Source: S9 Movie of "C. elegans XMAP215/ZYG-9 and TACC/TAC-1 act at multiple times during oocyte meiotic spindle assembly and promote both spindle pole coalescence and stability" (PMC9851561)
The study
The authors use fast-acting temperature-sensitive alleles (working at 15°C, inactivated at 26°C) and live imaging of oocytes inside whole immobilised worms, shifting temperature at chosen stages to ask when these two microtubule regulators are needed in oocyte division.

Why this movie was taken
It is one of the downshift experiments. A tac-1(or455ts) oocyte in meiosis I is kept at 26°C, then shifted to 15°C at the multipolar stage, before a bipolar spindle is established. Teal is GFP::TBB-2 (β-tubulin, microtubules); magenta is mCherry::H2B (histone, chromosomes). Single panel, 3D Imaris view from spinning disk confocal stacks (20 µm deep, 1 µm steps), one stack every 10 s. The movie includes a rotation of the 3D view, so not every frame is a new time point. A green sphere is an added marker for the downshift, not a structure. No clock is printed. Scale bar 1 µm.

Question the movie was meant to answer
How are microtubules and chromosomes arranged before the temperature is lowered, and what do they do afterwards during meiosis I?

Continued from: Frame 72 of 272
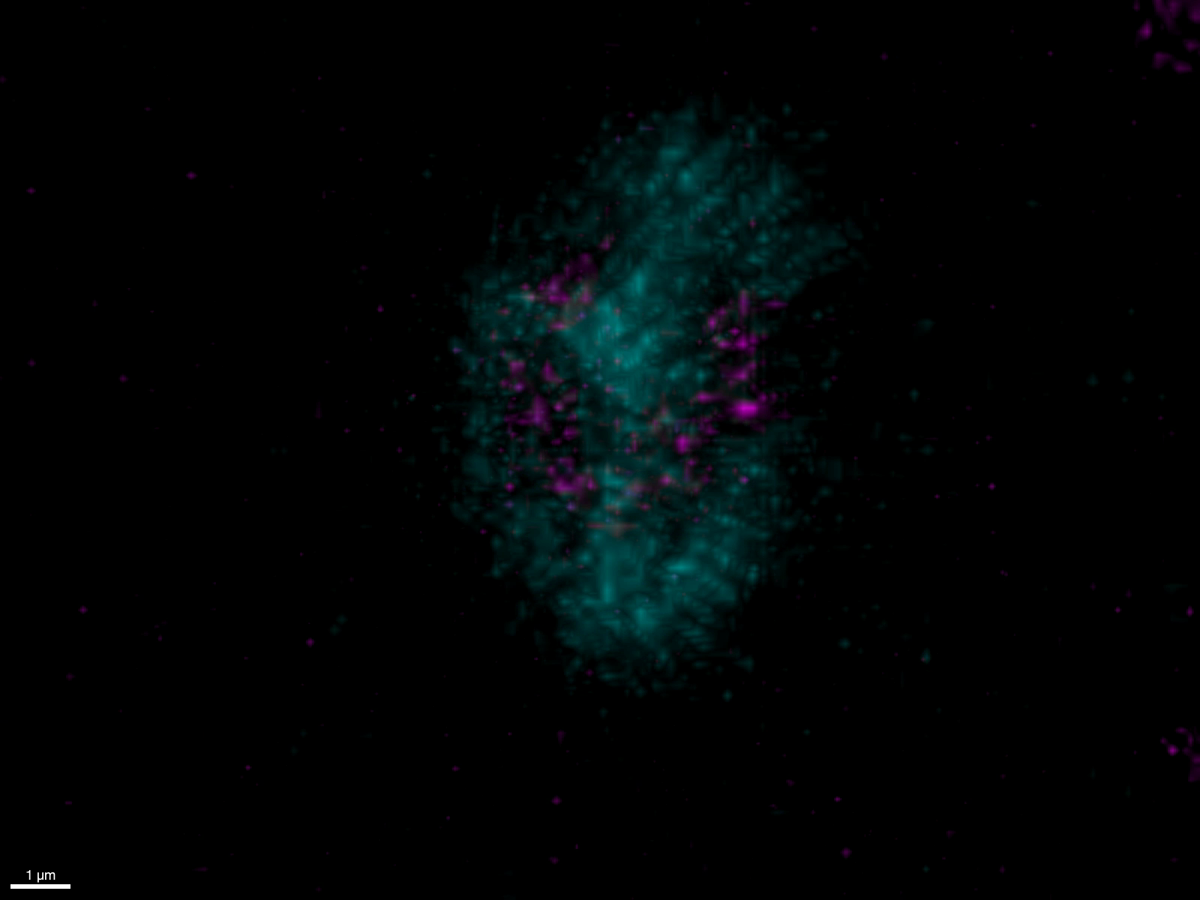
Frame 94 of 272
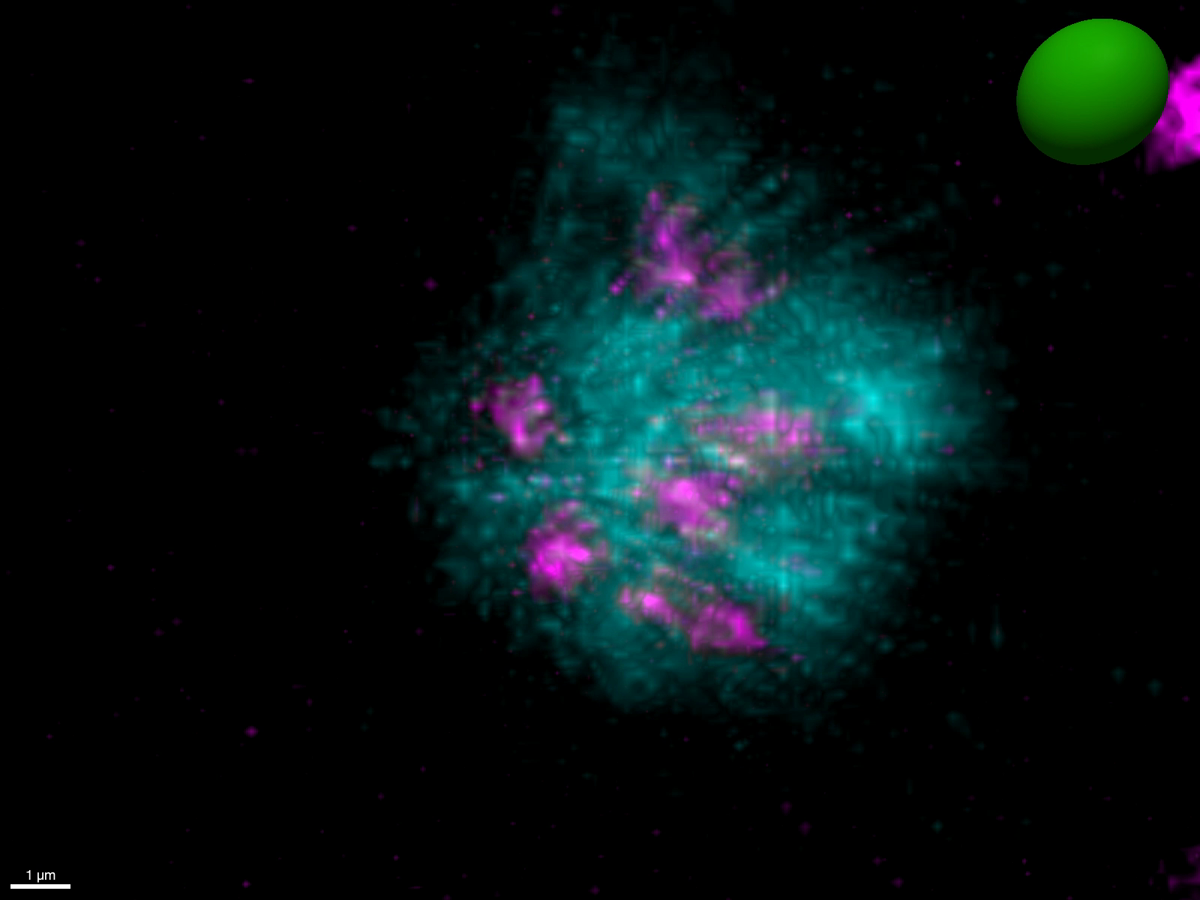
The oocyte has now been shifted to 15°C, as the marker has shown since about 20 stacks ago (frame 74), with its spindle still multipolar, and it is reorganising rather than losing its microtubules. Around the shift the elongated array becomes rounded within two or three stacks, probably partly by tilting. GFP::TBB-2 then goes from this diffuse array to bundles streaming past the bivalents. On one side these gather into two lobes, and one of them brightens into a focus about 2 µm beyond the nearest bivalent. A separate, weaker extension passes the outermost bivalent. Restored TAC-1, working with ZYG-9, could be helping bundle ends gather, but the timing alone does not prove it.

The H2B bodies now resolve into six, the expected bivalents, with no congression. Their spread appears to widen from about 5 to nearly 8 µm, but the array enlarges and shrinks in step with it, at one point by over a quarter within a single stack. This is therefore mostly apparent magnification as the spindle changes depth, not chromosomes dispersing. H2B brightens too, including in the neighbouring nucleus, so the stronger tubulin signal is at least partly optical. The long axis I followed earlier was probably not a spindle axis, since the array is now broad and lacks an opposed second pole.

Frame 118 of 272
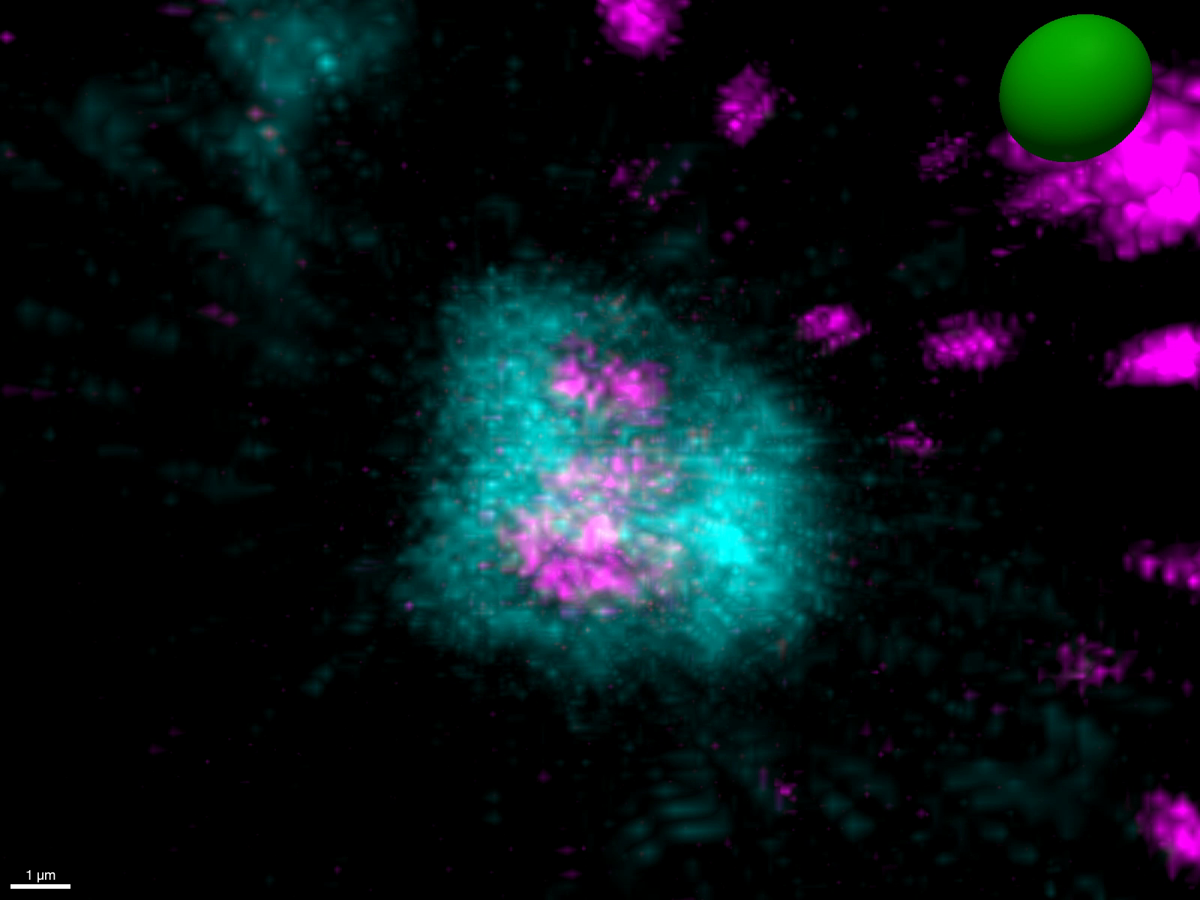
The oocyte is beginning to order its bivalents between two tubulin-rich sides, an early move toward bipolarity after the downshift. The outlying bivalents draw inward until the H2B bodies form a rough column about 4.5 by 3 µm, with no tight metaphase plate yet. The group narrows from about 4 to 3 µm while the whole array keeps nearly the same size, so the gathering is not just a change of depth. GFP::TBB-2 collects on both flanks: one develops a bright focus about 2 µm from the chromosomes, while the opposite side stays broad after briefly tapering to a point. An upper lobe also shrinks into the body of the array, as if an extra pole were merging, though the outline remains angular and probably not fully bipolar.

Restored TAC-1, with ZYG-9, may be stabilising poles so that motors can gather bundle ends and bivalents can balance between them, but normal progression could contribute. The late brightening affects surrounding H2B bodies too, so it does not show added microtubules.

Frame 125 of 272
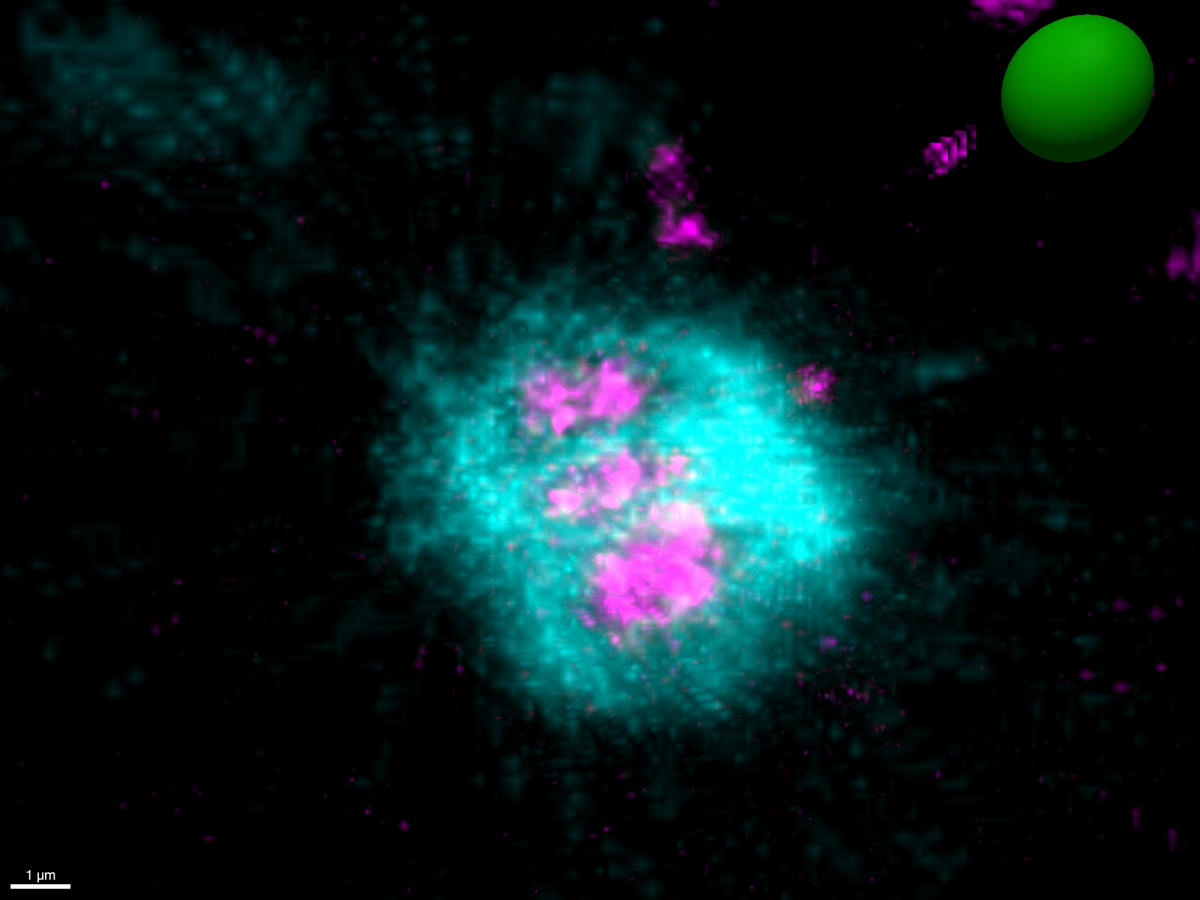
The oocyte holds its bivalents between two tubulin-rich flanks, with one bivalent now visibly pointing its two halves toward them, so it has a likely spindle axis but not yet two poles. The outermost bivalent, still separate since the six bodies were resolved, appears as two H2B lobes lying across the column, as expected if its homologs face opposite flanks. Below it a second two-lobed body, one or two bivalents, separates from a larger mass holding the rest. In other work, bivalents turn along the spindle axis as bipolarity is established (PMC10329006), so this orientation favours an axis between the flanks.

The focus I noted last time broadens almost at once into a band about 3 µm long beside the H2B column. It therefore looks less like a settled pole than a wide gathering zone for bundle ends. The other flank stays weaker and diffuse. The column is still about 4.5–5 µm long, so there is little further congression. H2B brightens by about as much as tubulin, so the stronger bundles do not show added microtubules, and TAC-1's part cannot be judged from brightness. A small H2B body at the array's edge is probably a nucleus outside the oocyte, since neighbouring bodies shift past as the worm or oocyte moves.

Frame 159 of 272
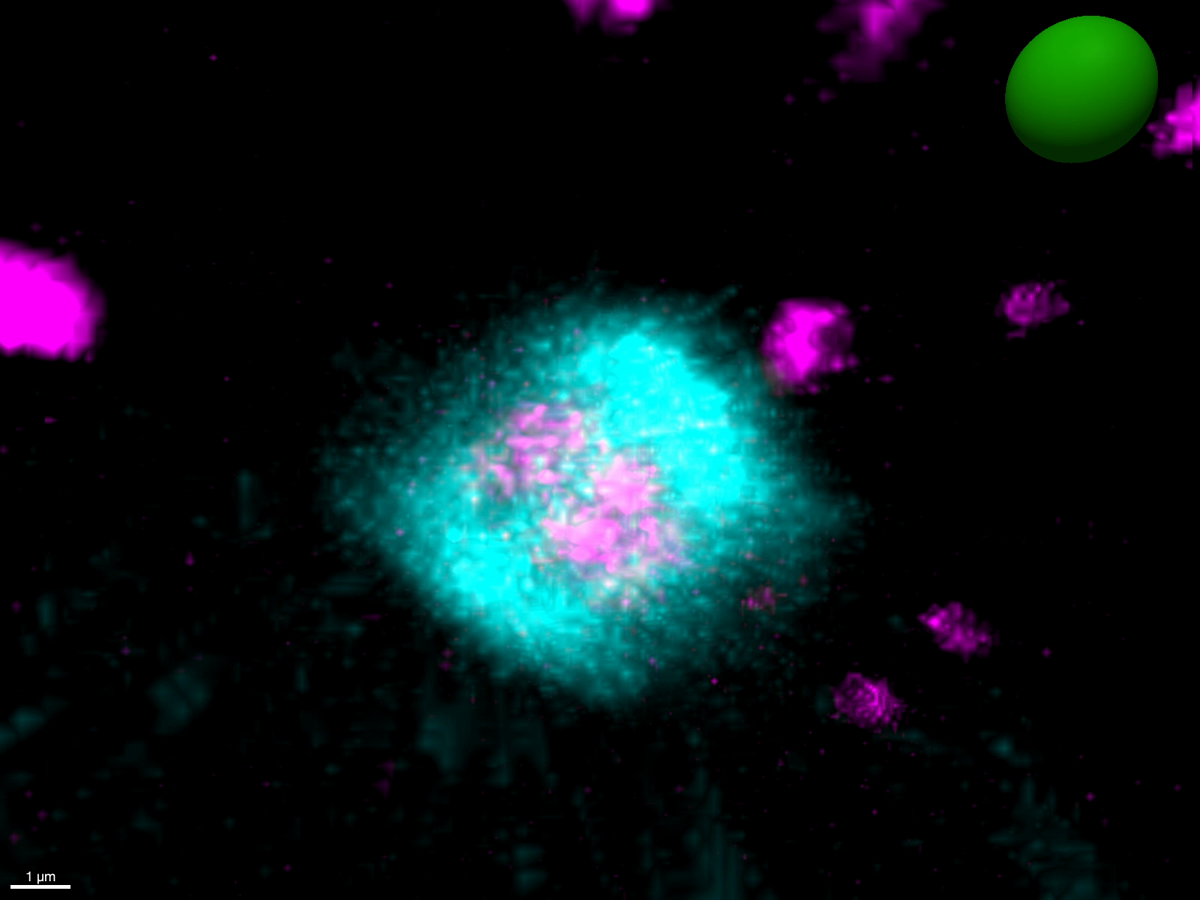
The oocyte now builds up the weaker flank, so tubulin-rich masses sit on opposite sides of the bivalents and an early bipolar arrangement looks likely. GFP::TBB-2 there rises and dips at first, then stays strong through the second half of the interval. The stronger flank briefly shows two lobes with a notch between them, then becomes one broad mass, as expected if minor poles coalesce. The masses are centred about 4 µm apart, on an axis roughly perpendicular to the chromosome column, but both remain broad, and faint tubulin corners persist beyond the column's ends.

The H2B column shortens modestly, from about 5 to 4 µm, and its three groups close into two overlapping ones. This suggests congression, though tilt may contribute and there is no tight metaphase plate or homolog separation. Restored TAC-1, with ZYG-9, is probably helping to stabilise bundles while motors and crosslinkers gather their ends. If so, an array left multipolar at 26°C can still be reorganised, although normal progression could also contribute.

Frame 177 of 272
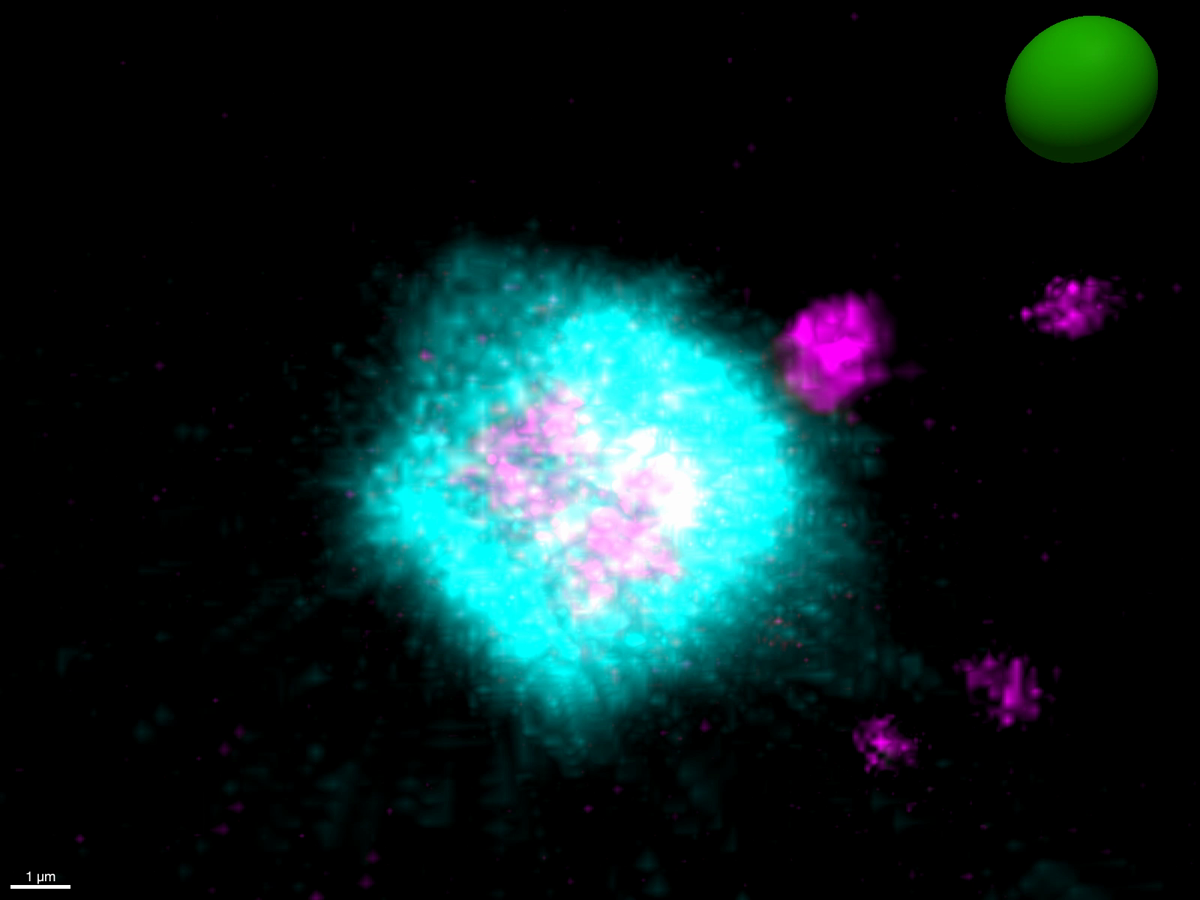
The oocyte's two tubulin flanks join into a shell around the bivalents, probably because the spindle is turning toward an end-on view. Early in the interval GFP::TBB-2 still forms separate masses on either side of the chromosomes. From about the middle onward, strong tubulin links them past one end of the chromosome column, leaving a nearly continuous shell about 7 µm across. Meanwhile the H2B group keeps its length, about 4–4.5 µm, but broadens from about 3 to nearly 4 µm, from a column toward a disc. A plate of bivalents seen first from its edge and then more face-on would change in this way, so the early bipolar arrangement need not have been lost. Splaying of flanks that were never stable poles remains possible.

A faint lobe persists beyond the column's other end, perhaps an unabsorbed minor pole. The gap between the two H2B groups runs across the column rather than separating chromosomes toward the flanks, which argues against homolog separation. Total tubulin rises little compared with H2B, so I cannot credit restored TAC-1 with new microtubules here; in other work, loss of ZYG-9 raises rather than lowers spindle microtubule levels (PMC7328010).

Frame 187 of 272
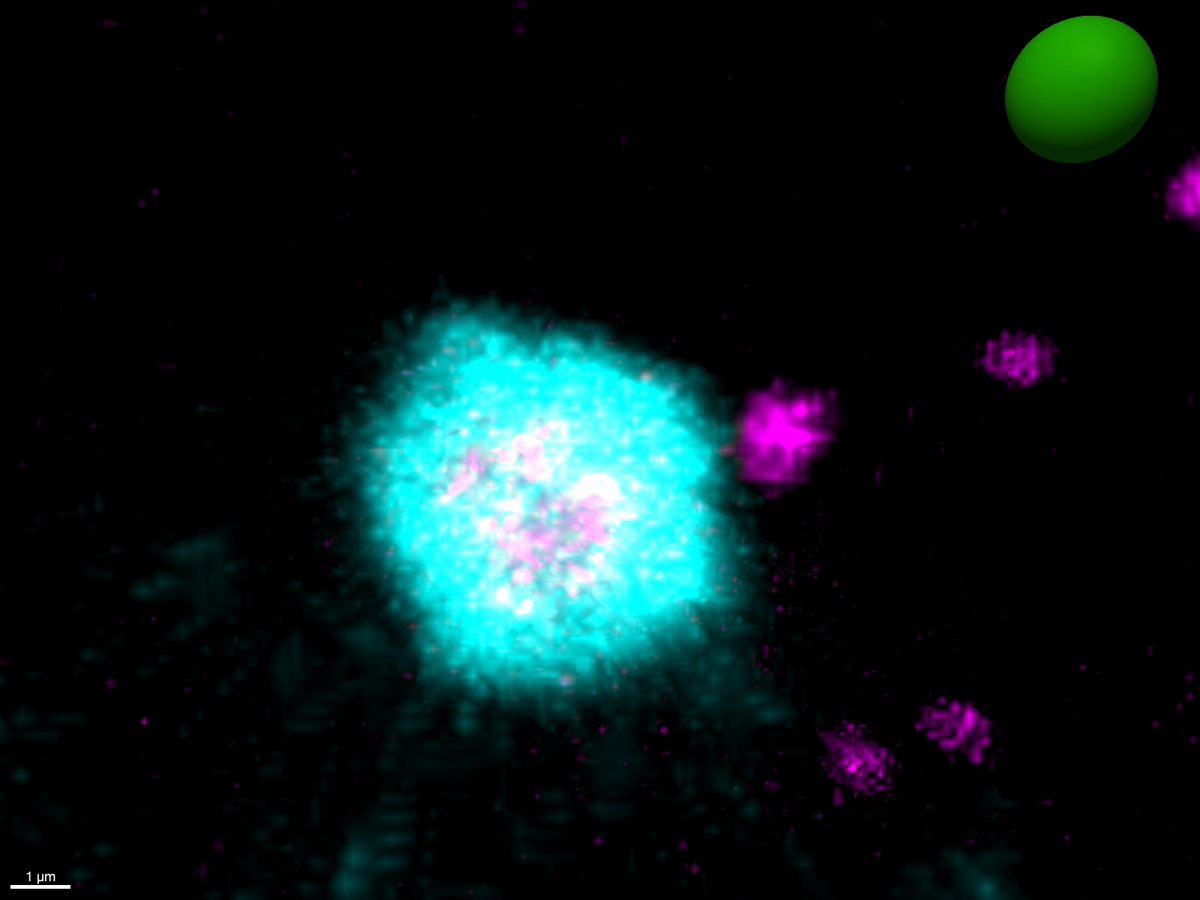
The oocyte absorbs its last visible extra lobe and its array becomes smoother and rounder around the bivalents, but still shows no two opposed poles. The faint lobe I suggested was an unabsorbed minor pole first brightens as a distinct bump with a notch beside it, then joins the main body within a few frames. The tapered point on the opposite side also rounds off. These changes fit extra poles coalescing, with motors and crosslinkers pulling bundles inward and restored TAC-1, with ZYG-9, probably helping to keep the poles stable.

The array's width falls from roughly 7–8 to 6–6.5 µm, but the H2B group shrinks by the same proportion, from about 4.5 to 3.8 µm. The whole spindle may therefore simply lie deeper or tilted, and real compaction is not shown. GFP::TBB-2 looks more even across the array, but much of it is now at the top of the display range, which hides any internal poles. The bivalents stay in two loose groups with no homolog separation. An end-on view could hide a spindle axis, so the lack of visible poles does not show that bipolarity has failed.

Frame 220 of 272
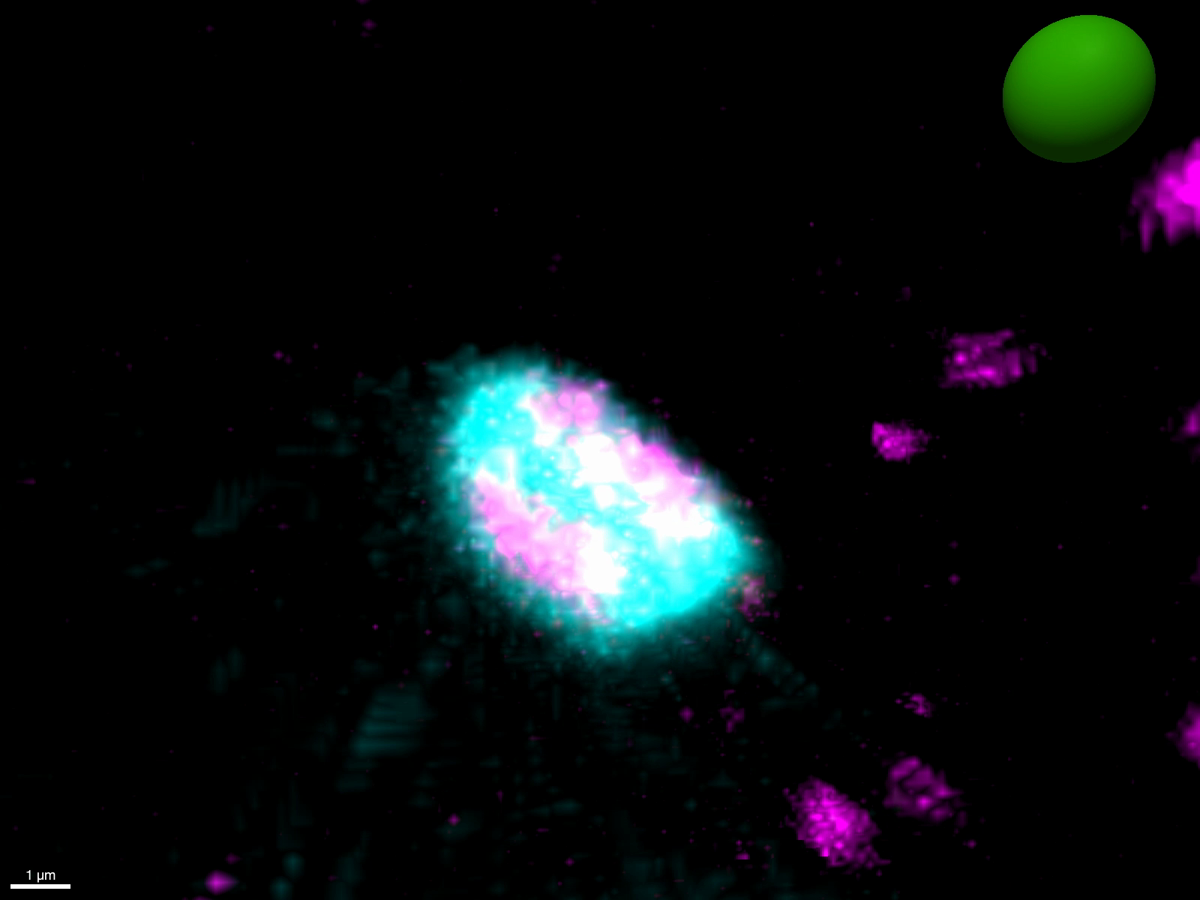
The oocyte has probably aligned its bivalents, turned its spindle and reached the onset of anaphase I, so an array that was multipolar at the downshift appears to have become bipolar enough to separate homologs. The H2B bodies first form a ring around a hollow centre, as expected for a metaphase rosette seen down the spindle axis. The ring then opens into a horseshoe, and in the last 10 or so frames into two parallel bands, each about 3–3.5 µm long and about 2 µm apart, with tubulin between them. The gap has not yet begun to widen, so separation is at most just starting. My earlier doubt about bipolarity probably reflected the end-on view.

A tilted ring could also look like two bands, but here they come to lie at the array's outer edges with little tubulin beyond, which favours homolog separation. The array flattens from a rounded 6 µm to about 6 by 4 µm, and its total tubulin falls by about half while total H2B ends where it began. In other work, C. elegans spindles shorten and rotate around anaphase onset, polar microtubules are lost, and microtubules persist between separating chromosomes. Restored TAC-1 probably allowed this, but neither rescue nor equal segregation is proven here.

